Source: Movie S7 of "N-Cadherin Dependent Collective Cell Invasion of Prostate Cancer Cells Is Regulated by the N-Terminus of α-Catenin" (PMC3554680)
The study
The authors film human PC3 cells, a line from a bone metastasis of prostate cancer, embedded in 3D Matrigel, and change cadherin-complex proteins to test what cell-cell adhesion does in cell shape, grouping and migration.

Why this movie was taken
It is part of the N-cadherin silencing test. The caption gives the cells as KD2, a PC3 clone stably expressing shRNA against N-cadherin, with about 99% of the protein removed; comparison cells (parental, scrambled shRNA) are not shown here. The frames show only a clock and scale bar, so the clone is known from the caption and file order alone. Single panel, greyscale transmitted-light view with shadowed relief; no fluorescent marker is shown. Cells were filmed after two to three days in Matrigel, one frame every 10 min. The clock is hour:min and runs from 00:00 to 07:00. Scale bar 20 µm.

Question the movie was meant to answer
What do PC3 cells with silenced N-cadherin do in 3D Matrigel over several hours, in shape, contact with neighbours and position?

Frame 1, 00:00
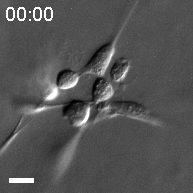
These are PC3 prostate cancer cells in Matrigel, a laminin-rich basement-membrane gel. In such gels, cells generally grip the matrix through integrins, push out protrusions with actin, and pull the body along with myosin. N-cadherin normally binds its counterpart on a neighbouring cell and, through β- and α-catenin, couples the two actin networks, so that pulling cells can stay joined and move as a group. With about 99% of N-cadherin removed, according to the caption, the movie probes whether these cells can still hold on to one another; other adhesion molecules could partly compensate.

The cells begin as a loose, open cluster with mixed shapes. Several are compact and rounded, roughly 15 µm across, while others are spindle-shaped. The upper spindle cell sends a thin process more than 35 µm into the gel, a sign that it is polarised and probably gripping matrix. Its opposite end tapers to a narrow link with a rounded neighbour, and other cells meet at small points with bare gel between them, rather than along broad, flattened junctions. That fits weak cohesion, but one frame cannot show whether cells are parting or meeting, and some apparent contacts may be overlaps in depth, since several processes lie out of focus.

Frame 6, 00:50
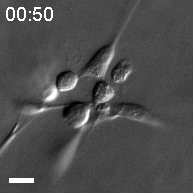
The cells largely keep their arrangement over these 50 minutes: each body shifts by no more than about 2 µm, and none clearly joins or leaves the cluster. The activity is local. The middle rounded cell's flank bulge sharpens from a smooth swelling into a blunt corner while its granular contents rearrange, as if its cortex and cytoplasm are being remodelled without net movement. Below it, a faint curved edge appears by about 00:40 between the small cell and the right-hand spindle cell, the first sign that a surface there is being pulled into shape. Both changes are probably actin and myosin working without enough grip or polarity to carry a body forward, though Matrigel confinement could also hold the cells back.

The spindle cell keeps its long process in the gel and its narrow link to the rounded neighbour. Such stability suggests the link is a real attachment or a matrix-anchored tail, so losing most N-cadherin has not abolished every contact, but it does not broaden into a junction either. The separate oval cell shifts 1 to 2 µm in much the same direction as its neighbours, without engaging them, so this movement may be shared through the gel rather than its own. So far, then, weak cohesion has not produced rapid scattering.

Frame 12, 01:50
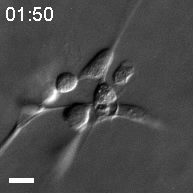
The most active spot is now the middle of the cluster, where the middle cell widens against the small cell below it, turning a narrow contact into a broad apposition. Beside it, the curved edge facing the right-hand spindle cell sharpens and draws back about 4 µm, fastest in the first 20 minutes, and leaves a rounded lobe. Actomyosin contraction of the cortex probably drives this rounding. Whether the lobe belongs to the small cell or the middle cell is unclear, and overlap in depth could imitate a junction, so this is weak evidence for renewed adhesion.

The upper spindle cell's body slips about 2 µm back from its long process, which stays out and thins at the base, as expected if the tip is still anchored in matrix. The middle, rounded and oval cells shift 1 to 2 µm in the same direction, so part of this may be the gel carrying them together rather than each cell pulling. The narrow link to the rounded neighbour persists, and no cell leaves. Contacts are being reshaped, but without visible scattering.

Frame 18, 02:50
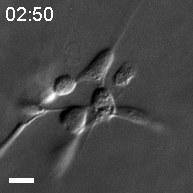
The middle of the cluster is remodelling while the group shifts together. The top of the middle cell sinks about 4 µm toward the small cell below, and between about 02:10 and 02:30 its flank bulge flattens into a smooth edge. By 02:50 that edge sweeps over the former lobe, so the pair share an almost continuous outline. Cortical actomyosin tension probably smooths the surface. Both rounded cells and the oval cell move about 3 µm in broadly the same direction, so most of the middle cell's descent is shared with its neighbours and may be carried by the gel. The blurred boundary could mean closer apposition, overlap in depth, or folds within one cell, so I would not call it a restored junction.

The upper spindle cell's short process lengthens as the middle cell moves down and still appears to reach it, suggesting a tether under tension. The upper rounded cell moves with the group, and its narrow link to the spindle cell holds. At the far left, a web-like extension narrows to a cable, probably as membrane retracts along an anchored process. None leaves: residual contacts or matrix anchorage still hold this loose group in place.

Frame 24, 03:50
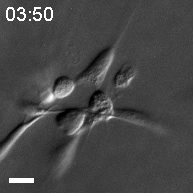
The cells still shift together without sealing together. The middle cell moves another 2 to 3 µm away from the upper spindle cell's long process, and the small region beneath it now continues into the same granular mass. The crease between them has softened, so this may be one contracting cell with a folded base rather than two; no new junction need be invoked. Both rounded cells move about 2 µm in much the same direction, the lower one away from the middle cell, so the group is being carried along rather than pulled inward.

The spindle cell keeps its long process in the gel. Granular cytoplasm advances into its short process, turning the thin tether into a blunt corner by 03:50. At that moment it no longer clearly reaches the middle cell, so that contact has either slipped or left focus. Fragile contact would fit low N-cadherin.

The far-left cable begins to thicken from about 03:20, from roughly 4 to 6 µm and most at the field's edge, as if cytoplasm is arriving along it from a cell body outside the view. From its fork a fine oblique thread becomes visible, also from about 03:20, pointing beneath the upper rounded cell; it is probably a new protrusion or a retraction fibre. The upper rounded cell's link survives, faintly, and no cell leaves the group.

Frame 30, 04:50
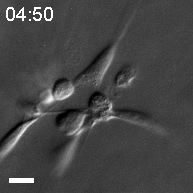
The main activity moves to the far-left process, where two neighbours appear to be meeting. The partly out-of-focus cell beside the upper rounded cell extends a blunt lobe about 5 µm toward the process's forked end, gradually from about 04:00, and by 04:50 its edge reaches the fork. Actin-driven protrusion or cortical blebbing could produce this, and overlap in depth could mimic contact. The process itself thickens steadily along its shaft, from about 6 to 8 µm and most where it meets the field's edge, while its fork draws back 3 to 4 µm. Cytoplasm, probably the front of a cell body lying outside the view, is moving into it, which makes it look like part of a living elongated cell rather than merely a retraction remnant.

The spindle cell's body shifts slightly toward its long process, whose base thickens, so it may be starting to pull outward on its matrix grip. Its short process tapers back to the middle cell at 04:00 and then shows a gap again, so this contact is intermittent, in touch or in focus. Beneath the middle cell, small spikes smooth into a concave edge, consistent with tension between anchored ends. The link to the upper rounded cell holds; low N-cadherin still produces neither scattering nor an obvious broad junction.

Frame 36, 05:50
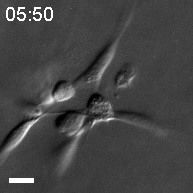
The spindle cell is now shifting its mass outward along its matrix grip. Its body slims, the base of its long process fills out, and the granular cytoplasm at its rear draws in from the side facing the upper rounded cell. Myosin-driven contraction at the rear, pushing cytoplasm toward the anchored end, would explain this. A faint tail again narrows from it toward the middle cell's dome from about 05:10, so that contact may persist as a thin tether or trailing fibre. The rounded cell settles about 1.5 µm the other way, so their link is faint and stretched, but not visibly broken.

The far-left cell's body travels into view: its widest part, about 9 µm across, moves in from the field's edge toward the fork, while from about 05:00 the shaft behind it narrows. This is translocation of a living elongated cell, not just swelling of its process. The neighbour's blunt lobe loses its rounded margin by about 05:20 and blends into the fork. Contact has either persisted or been obscured by overlap in depth; a sealed junction cannot be inferred.

The middle cell settles another 1 to 2 µm, its granules massing at the base beneath a smooth dome, while its lower edge stays taut. Cells elongate and pull, yet none leaves the group.

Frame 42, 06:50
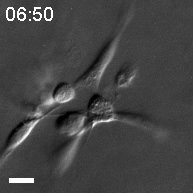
The far-left cell keeps advancing into the cluster as an elongated, polarised migrator. Its rear narrows to a tail while its granular body fills out behind the fork, so it now shows a complete spindle shape. Ahead of it, the oblique thread seen since about 03:20 becomes more distinct from about 06:00, and by 06:50 it is a clear slender process reaching roughly 15 µm past the fork, beneath the upper rounded cell. It has hardly lengthened, so the cell is probably following a branch laid down earlier, with myosin contraction at the rear bringing up the body, though part of the sharpening may simply be focus. The horizontal thread toward the lower rounded cell stays faint but present, so neither branch has been given up.

The process passes its neighbours without visibly broadening into a junction, which fits individual movement with low cohesion. The upper rounded cell becomes more circular and settles about 1 µm, its link to the spindle cell still faint. The spindle cell's outward shift slows nearly to a halt, its rear granules mostly rearranging, while a faint tail still points to the middle cell. The far tip of the right-hand spindle cell rounds into a blurred knob, either a swelling protrusion or one leaving focus. No cell has left the group.

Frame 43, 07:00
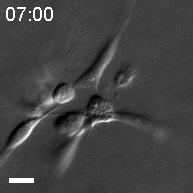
The cells hold their arrangement over these last 10 minutes, and remodelling stays within individual cells. The spindle cell's long process looks narrower and more sharply drawn, still reaching far into the gel, while granules at its rear shift toward one flank. Tension along an anchored process could thin it this way, though a small change in focus could too. The far-left cell keeps its full spindle body and its slender process beneath the upper rounded cell, with no clear further advance, and its side thread toward the lower rounded cell is still visible.

Over seven hours, most of these cells have stretched, contracted and shifted by micrometres, meeting through narrow or ambiguous contacts without clearly building a broad junction. One, the far-left cell, migrated: its widest part moved nearly 20 µm in from the field's edge, on its own. Several others shifted about 7 to 10 µm in broadly one direction, which may be partly the gel carrying them. That fits weak cohesion after N-cadherin loss, but the cells neither scattered nor clearly migrated as a joined group. Matrix anchorage and residual adhesion probably restrain them; without the comparison cells, this movie cannot assign the behaviour to N-cadherin.

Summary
In Matrigel, PC3 cells probably grip the matrix through integrins, extend actin-based processes and contract with myosin; N-cadherin would normally link neighbours into one pulling unit. This KD2 group began at 00:00 as rounded and spindle cells meeting at narrow points. By 01:50 the middle cell had broadened against the region below it, and by 03:50 the two shared a granular mass, either two cells pressed together or one folded cell. Its lower edge became a taut arc by 05:50. The upper spindle cell slipped back until about 03:30, then shifted outward along its long process and slimmed by 05:50. Its reach to the middle cell was intermittent, with a gap at 03:50 and a faint tail again from about 05:10, while its link to the upper rounded cell became faint. The far-left cell did most of the migrating: its body entered along an existing process from about 03:20, and its widest part travelled nearly 20 µm from the field's edge by 07:00. The middle, rounded and oval cells shifted roughly 7 to 10 µm in broadly one direction, yet the loose group persisted.

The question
Partly. In this one field, the cells kept mixed rounded and spindle shapes and remodelled their processes; most moved slowly, and one elongated cell clearly migrated. Their contacts stayed narrow or ambiguous, and none clearly became a broad junction (00:00 and 07:00). The spindle cell's on-and-off reach to the middle cell (03:50 to 07:00) fits fragile contact, although focus contributes. The far-left cell advanced (03:20 to 07:00) while the oval cell remained separate, which fits individual behaviour; no cell left the group. For comparison, another film from the paper (Movie S2, PC3 cells in Matrigel) shows a broad strand of closely apposed cells extending by tens of micrometres in seven hours, but it is a different field and not the matched scrambled-shRNA control. The middle region could hide a close contact, since depth overlap is unresolved. Knockdown and adhesion molecules are not visible, so this movie cannot show that N-cadherin loss caused the behaviour.

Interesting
1. The middle, rounded and oval cells shift in broadly the same direction. Faint debris in the gel moves about 4 µm the same way, so gel creep or stage drift probably accounts for part of it; coupling through the gel or thin tethers could add the rest. The out-of-focus lower process is a poor reference, because it lies nearly along the direction of movement. The spindle cell's outward shift and the far-left cell's advance run against this trend, so they are the safer signs of active movement. Confidence is moderate for the shared shift, low for its cause. Beads in the gel would map its deformation; laser-cutting a process would show which cells recoil.

2. The far-left cell's body moves along a process already present at 00:00, and the slender branch ahead of it was visible by 03:20. The cell may extend first and then haul its body forward along an anchored path. Confidence is fairly high in the advance and moderate in the mechanism. Labelling nucleus, membrane and F-actin in z-stacks, with integrin or myosin inhibition, would test this.

3. Rounded and spindle cells coexist within one clone, with little switching over seven hours; the far-left cell was already elongated when its body came into view. This could reflect stable differences in Rho/Rac activity, local matrix grip or cell-cycle stage. Confidence in the coexistence is high, but in any cause low. Longer tracking with Rho/Rac biosensors and a cell-cycle reporter would separate these.

